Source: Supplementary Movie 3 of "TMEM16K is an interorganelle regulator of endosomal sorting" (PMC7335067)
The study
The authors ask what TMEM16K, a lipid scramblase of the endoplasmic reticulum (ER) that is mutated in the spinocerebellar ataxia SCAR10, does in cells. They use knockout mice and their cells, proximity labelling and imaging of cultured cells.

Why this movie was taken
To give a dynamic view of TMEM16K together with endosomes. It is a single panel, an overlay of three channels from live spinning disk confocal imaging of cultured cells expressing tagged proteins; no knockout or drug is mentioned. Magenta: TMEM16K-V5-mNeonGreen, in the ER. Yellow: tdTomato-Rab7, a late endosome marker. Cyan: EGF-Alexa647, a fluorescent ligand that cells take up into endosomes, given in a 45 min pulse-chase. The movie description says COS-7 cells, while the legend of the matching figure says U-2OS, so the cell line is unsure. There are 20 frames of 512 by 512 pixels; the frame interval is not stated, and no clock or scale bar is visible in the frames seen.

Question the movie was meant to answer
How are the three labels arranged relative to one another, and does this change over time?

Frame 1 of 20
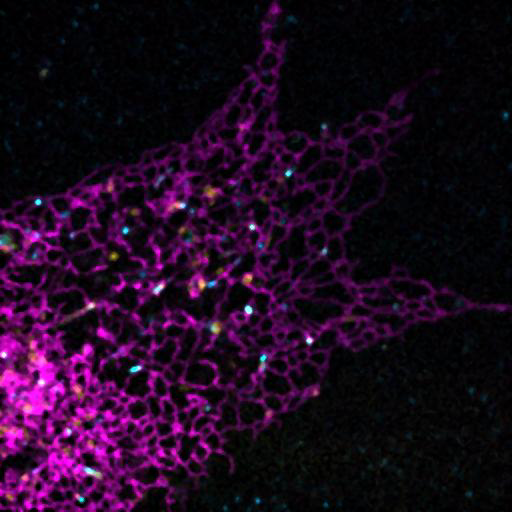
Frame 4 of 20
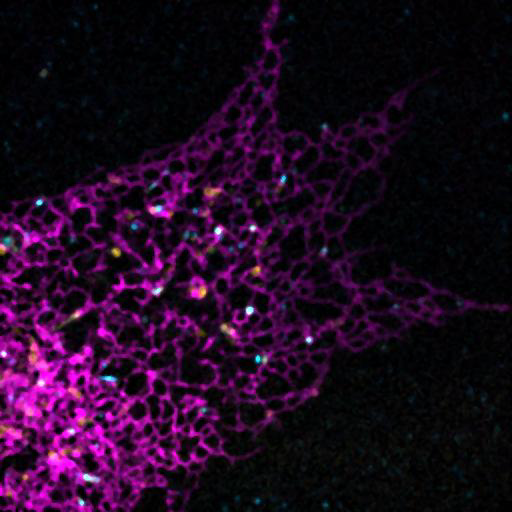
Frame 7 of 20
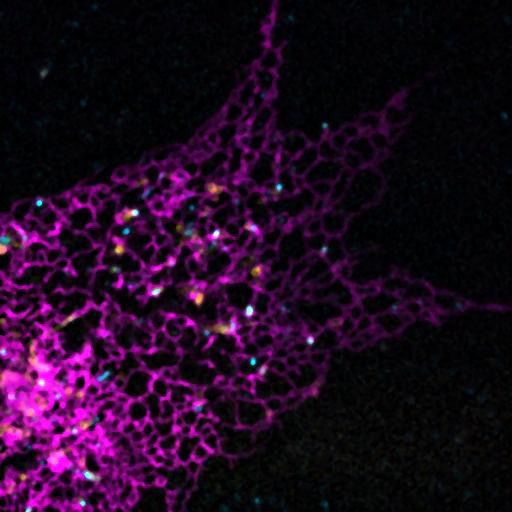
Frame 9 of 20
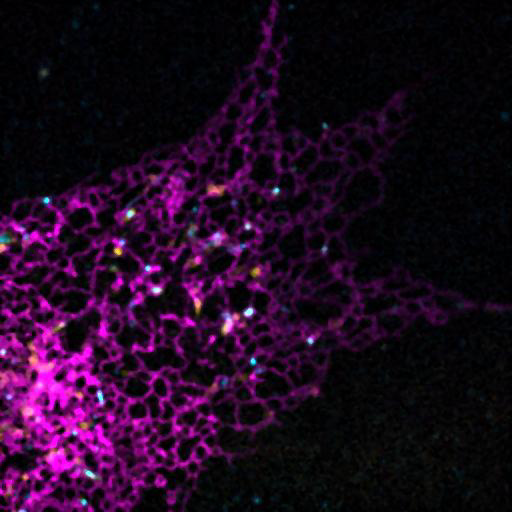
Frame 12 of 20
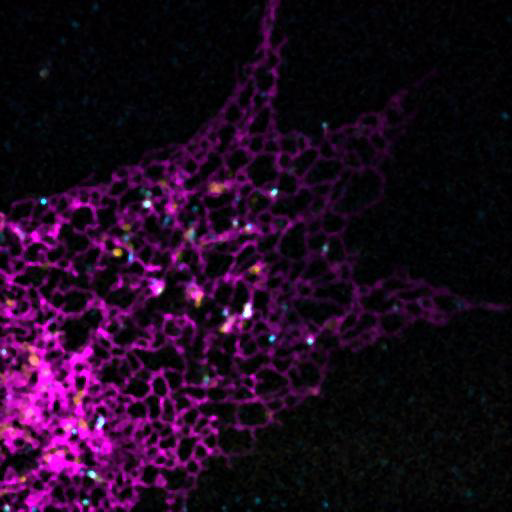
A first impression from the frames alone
The tailed Rab7 structure shortens toward an inner tip that seems almost fixed, as if reeled in. By eye, the bright outer head moves inward over many frames while the faint inner end stays near the border of the dense ER, so the structure shortens instead of translating as a whole. The notes read this as a tubule leading its endosome. A pinned tip with the body retracting toward it is a different mechanism: a membrane tether anchored at dense ER or on a microtubule, shortened by tension or membrane flow. Its gradual progress contrasts with the stop-and-go of other carriers. The tip is dim, so its position is uncertain.

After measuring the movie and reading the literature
A tailed endosome shortens, but its tip moves
In one cell, one late endosome with a tail pointing toward the cell centre moves inward and looks shorter, but the visible end of its tail also moves inward at first, so the images do not show an endosome being reeled in by a fixed tip.

This rests on one structure in one cell, with no microtubule or motor label, z-stack or frame interval; mechanism cannot be tested here.

A tailed Rab7 structure lies beside the ER gap. Its bright head is outermost and its thin tail points to the dense ER. It is not drift, clipping or motion blur: the ER moves at most 0.4 px, clipping is at most 2%, and the tail persists while the head stands still.

The first reader saw the head come in while the tip stays almost fixed. The head does come in, about 43 px in uneven steps of 0-13 px, and head-to-tip distance does fall, from 37 to 21 px at one threshold. But the visible tip also moves inward by more than 20 px, at threshold 16 (53 to 80 px) and at threshold 30 (46 to 75 px). A tip fixed throughout was the worst of four models in both signals tested (green BIC 468 against 416-422; Rab7 419 against 380). Rigid translation, a steadily moving tip and advance-then-stall are not reliably separable.

Several measurements limit this. At threshold 16 the tip stalls near 75 px from about frame 7; at threshold 30 it is still moving at frame 9. A hidden far tail of amplitude 20, about half the real tail, was missed in frames 1 and 2, though amplitude 30 was found in 9 of 9 tests. So early tip motion could partly be a visibility effect. Tail signal also flickers two- to fourfold.

The ending does not help reeling-in. The head stops 15-20 px short, halves in brightness in frame 12 and is a blur in frame 13; a tailed endosome then appears further out in frame 14, possibly the same one. Focus loss is likely.

I favour a late endosome moving inward with its tail leading (about 55%), then loss of the tail end from view at roughly constant length (about 25%). The one other elongated carrier I tracked, chosen by eye, extends its inner tip while its head is static. Dynein and a microtubule track are inference.

The paper uses the movie only for dynamics and contacts. Fig. 5b is a still with a line scan of another endosome; Supplementary Figs. 4 and 5 are fixed-cell assays. Nearest opened paper: PMC5412567, where endosomal tubules collapse into the body or break at ER crossings; tubule retraction by motors is also published (PMC12459091). What remains new, a body drawn to an anchored tip, is possible but not shown (about 8%). Raw channels, a z-stack, known timing and a microtubule label would decide it.

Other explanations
1) VISIBILITY OR FOCUS: structure translates at roughly constant length (about 35 px) and its inner end is progressively lost in the thick dense ER. For: rigid model ties in Rab7 and is close in green; tail flickers 2-4 fold; apparent stall depends on threshold; the object blurs out in frames 12-13. Against: added signal of amplitude 30 beyond 75 px was noticed in 12 of 12 tests. About 25%.
2) ANCHORED TIP, body reeled in (the proposed reading), from the start or from about frame 7. For: head-to-tip distance falls in frames 7-11 with the threshold-16 tip at 72-80 px; a faint early far end is not excluded. Against: worst model when fixed throughout; threshold-30 tip still advances to frame 9; pooled tip drifts 73 to 79 px; head stops short. About 12%.
3) TAIL CONTINUOUS WITH THE PERINUCLEAR RAB7 CLUSTER at about (33,343), 87 px on the axis. For: axis aims at it, faint signal nearby in frames 7-8. Against: signal between 75 and 80 px stays near noise. About 6%.
4) MOTION BLUR OR OPTICAL STREAK. Against: tail persists when the head is still (frames 1-2, 4-5), round puncta in the same frames. About 2%.

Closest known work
NEAREST: PMC5412567 (passages opened): live endosomal SNX1 tubules scored by fate, including collapse into the endosome body and fission at ER crossings. Same: tubule-body distance shortens, ER nearby. Differs: the tubule returns to the body; SNX1 not Rab7. What is left as new: only the body closing on the tip of an inward-pointing Rab7 tail, seen once and not demonstrated as anchoring.
PMC12459091 (passages opened): LRRK2/LLOME lysosomal tubules extend to microtubule plus ends and retract via RILPL1-dynactin. Same: motor-driven endolysosomal tubule shortening. Differs: damage-induced, outward tubules.
PMC10203878 (passages opened): StARD9-dependent late endosome/lysosome tubules contacting ER. No fixed-tip shortening in passages read.
PMC8316374 (passages opened): SNX19 ties endolysosomes to ER, lowering motility and concentrating them perinuclearly; whole organelles, not a tail tip.
PMC3167862 (passages opened): early endosome runs and dynein; Rab5 puncta.
PMC4021352 (passages opened): motors shape ER-to-Golgi carriers; different pathway.
Search listing only, not opened: PMC7737607 (late endosome retrograde transport by dynein), PMC4071412 (motors and endosome shape).

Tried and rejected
- Tip fixed in frames 1-12: worst of four models in 2 of 2 signals, but rejected only for a tail of even brightness; a half-bright far end escapes detection in frames 1-2.
- A clean stall at 75 px: present at threshold 16, not at 30 before frame 9, so weakened.
- Stage drift, repeated frames: rejected. Overlay saturation: at most 2%. Motion blur: rejected.
- First kymograph threshold pass locked onto the perinuclear Rab7 cluster in frames 12-13; replaced by ridge-following, flank-subtracted profiles.
- Late-extension injection to 85 px merged with that cluster (reported tip 92), so it cannot give tip position.
- Progress smoother than other carriers: not upheld for this head, 0-13 px steps; other carriers' steps were not measured.
- Frame-14 object being the same endosome: plausible, unproven.

